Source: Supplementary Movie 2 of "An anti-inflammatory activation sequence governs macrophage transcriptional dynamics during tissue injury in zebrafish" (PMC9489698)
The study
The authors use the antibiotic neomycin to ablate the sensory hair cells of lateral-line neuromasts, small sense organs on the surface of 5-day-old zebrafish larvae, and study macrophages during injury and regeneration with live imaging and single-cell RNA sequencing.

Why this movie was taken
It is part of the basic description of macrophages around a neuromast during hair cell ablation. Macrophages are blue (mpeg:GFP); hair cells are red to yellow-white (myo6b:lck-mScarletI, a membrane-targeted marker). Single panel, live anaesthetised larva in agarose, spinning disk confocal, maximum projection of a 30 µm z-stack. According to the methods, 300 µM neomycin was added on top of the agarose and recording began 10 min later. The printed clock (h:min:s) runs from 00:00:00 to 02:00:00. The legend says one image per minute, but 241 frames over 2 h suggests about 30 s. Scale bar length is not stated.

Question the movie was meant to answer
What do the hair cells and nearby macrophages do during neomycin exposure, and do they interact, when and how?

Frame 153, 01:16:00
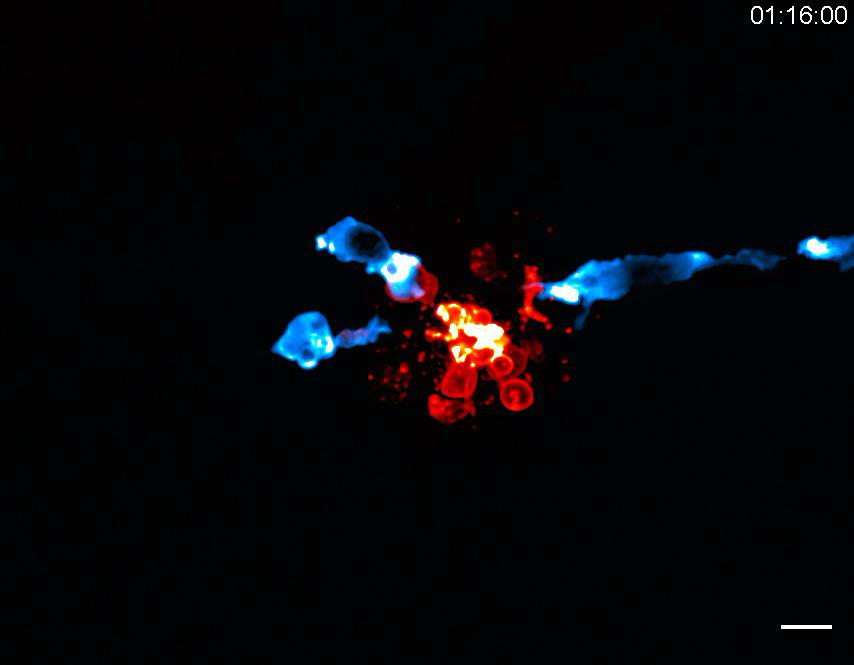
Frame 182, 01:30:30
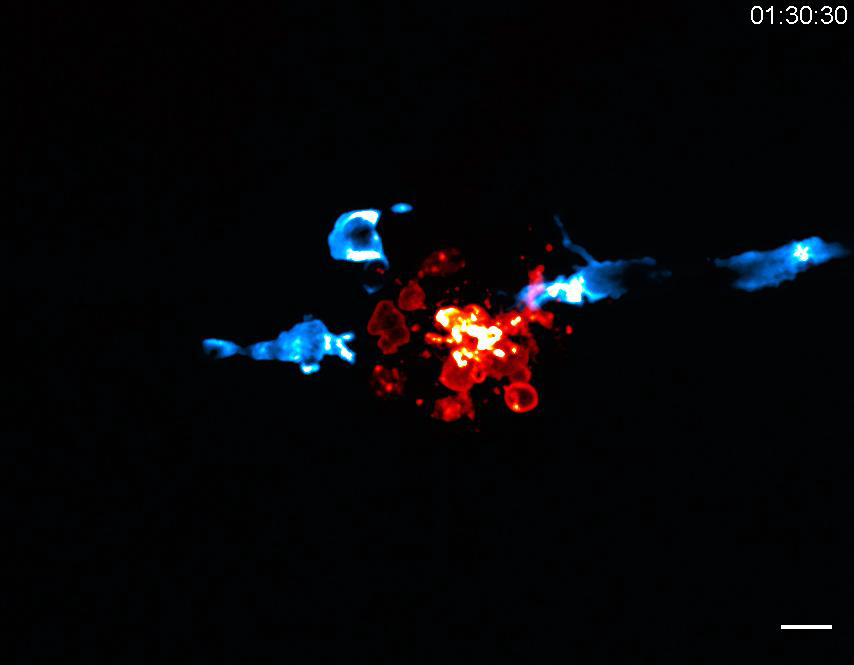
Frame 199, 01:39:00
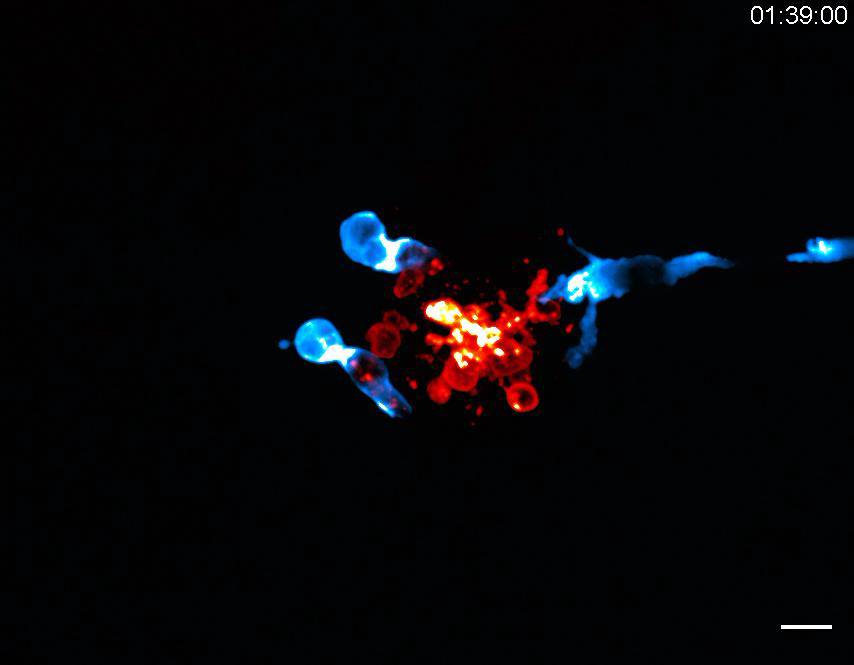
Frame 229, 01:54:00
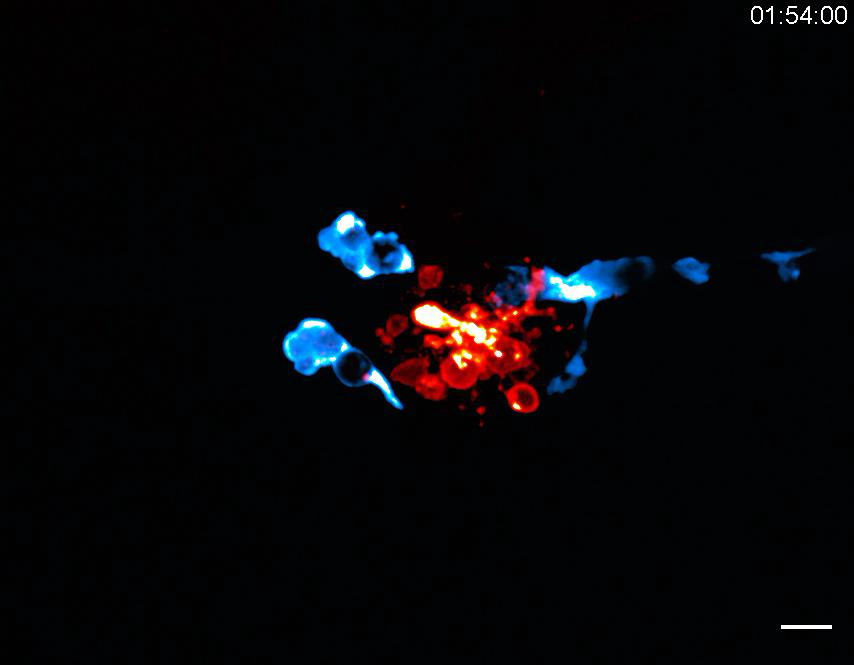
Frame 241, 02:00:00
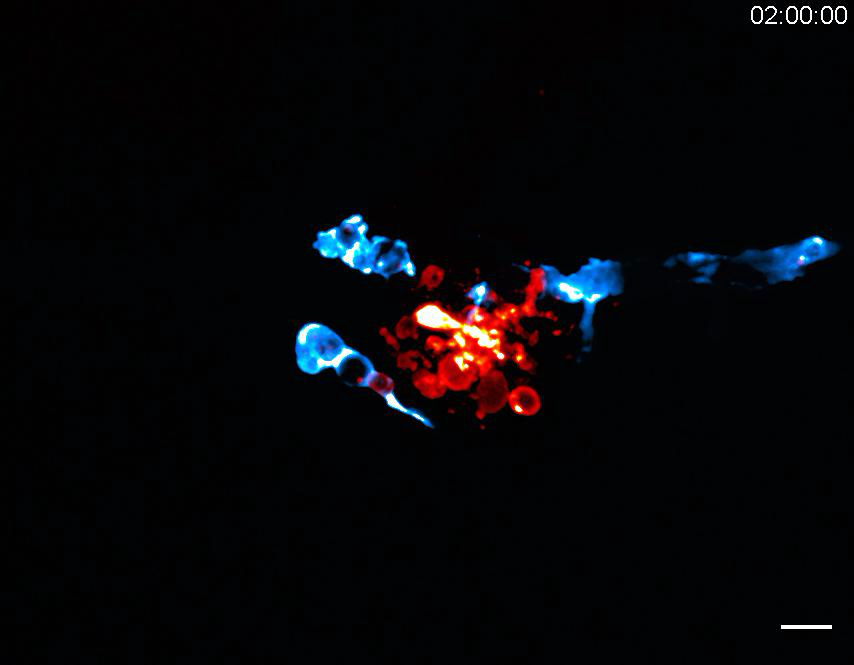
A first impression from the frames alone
A compact, club-shaped hair cell structure becomes intensely lck-mScarletI positive late in the movie and is not eaten. Seen in frames: from about 01:29 a rounded head brightens at the edge of the apical cluster. By 01:36-01:39 it is a saturated club pointing outward, and it keeps its shape to 02:00 while neighbours stay dim or fragment. Macrophages work close by without visibly taking it. My notes did not explain it. Inference: it could be a dying cell condensing its membrane, collapsed bundle and apical membranes being squeezed out of the epithelium, or a late-dying cell pulling surface membrane inward. A newly made hair cell is unlikely because it appears within minutes. Apical extrusion would be a disposal route separate from phagocytosis.

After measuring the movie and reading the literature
A bright club forms on one injured neuromast
In one injured sense organ a bright, stalked lump of hair-cell membrane grows sideways over about 12 minutes from a patch that was already there; it may be existing membrane sliding and clumping or one cell condensing, and this flat, saturated movie cannot show whether it is being expelled.

The tests that would decide this finding cannot be run: there is no z-stack, no unsaturated signal, no bundle or support-cell marker, and no second neuromast. What follows concerns one club in one neuromast.

When neomycin kills hair cells, their bodies fragment and macrophages take up debris, while a bright cluster at the centre, presumably hair bundles and apical surfaces, remains. The first reader saw a bright club grow from this cluster and suggested condensation or apical extrusion.

The club is real and persists to the end. It did not appear at 01:29: a crescent or patch was there from about 00:55-01:01. It changed fastest at about 01:34-01:46, when its tip moved about 27 pixels, with drift under 3 pixels.

Two measurements disagree about its origin. Total bright area changes by under 3% at all five thresholds while the club zone grows from 194 to 606 pixels and the rest shrinks by a similar amount. With a neck stretching as the cluster thins, this favours existing membrane sliding and clumping. But near-ceiling pixels rise by about 22%, and the registered images show a net gain of 91k, against 15k and 22k in control intervals; losses at discrete sites explain under half of the gain. The core also began shrinking before the club grew. These results favour some condensation, as in a shrunken cell drawing membrane together. Clipping, a fixed measuring zone and incomplete masking of white macrophage pixels limit both. I put sliding at about 50% and condensation at 30%.

Extrusion is not shown: the club remains joined to the cluster and its depth is unknown. A macrophage nears while the tip extends, but the gap to the head stays at least 17 pixels from frame 196, so pulling is only a lead. One apparent contact at frame 192 is unexplained, and at frame 241 a macrophage process reaches the cluster near the neck in projection. "Not eaten" therefore holds only for the head during this recording.

There are no independent repeats: Movie 3 is the same event and Movies 4-5 use another marker. I did not find the structure in the source passages searched or Fig. 1; Figs 2-5 and supplementary pages were not viewed.

The nearest opened paper reports neomycin-induced phosphatidylserine exposure on apical bundles and phagocytosis of debris. Bursting hair cells and apical blebbing are also known. What remains new is one live example of bright membrane gathering into a stalked club, with cause and fate untested. Interest is low.

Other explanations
1. One shrunken or late-dying hair cell condensing or taking apical membrane into its body: about 30%. For: an orange body with a bright crescent fills in; near-ceiling pixels and net registered signal rise; earlier cells show bright apical necks before breaking up. Against: bright area at lower thresholds is flat; the body was not traced from an intact cell. The left-cell counts in a check may include white macrophage pixels, and that region did not keep a lasting club (>=500 falls to 0 at frame 71 and 7 at 95), so they are weak support.
2. Apical extrusion into the water: about 8%. For: outward stalked shape, no visible uptake. Against: no depth; still joined to the cluster at the end.
3. Pull by a macrophage or debris: about 7%. For: gap falls from about 45 to 17 px in frames 195-203 as the tip extends. Against: 0 sustained contacts with the head seen; 1 event only.
4. Display, focus or overlap in projection as the main cause: about 5%. For: clipping, codec edge, no z data. Against: drift under 3 px and other bright patches stay in place.
A newly made hair cell does not fit a patch reshaping within minutes (inference).

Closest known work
Nearest: PMC7820375 (opened in passages). Same: neomycin in zebrafish neuromasts, macrophages engulf hair-cell debris, phosphatidylserine exposed on apical bundles within 90 s. Different: fixed samples in the passages read, no club. Left as new: one live example of bright membrane gathering into a stalked club.
PMC8319552 (opened in passages): live swelling and bursting of V-ATPase-mutant neuromast hair cells; no club in passages read.
PMC12236488 (opened in passages): apical phosphatidylserine exposure and blebbing in mouse hair cells; different tissue and scale.
PMC8555980 (opened in passages): mechanical damage displaces hair cells' apical ends and harms bundles; different cause.
PMC11602426 (opened in passages): live neomycin death timed to cell fragmentation; no apical remnant in passages read.
PMC4404912 (opened): no match for extrusion or bleb terms.

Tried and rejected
Onset at 01:29: rejected, patch visible from about 00:55-01:01. Strict conservation of signal: dropped, because near-ceiling pixels and registered net signal rise. Tip jump at 203-204 as a release event: not relied on because of a codec-like edge. Stage drift: too small. Frame-192 contact: isolated and probably a mask error, but not checked by eye on the mask. A check's kymograph ran out of memory and was redone in a check. Ten searches returned no title or opening describing such a club.

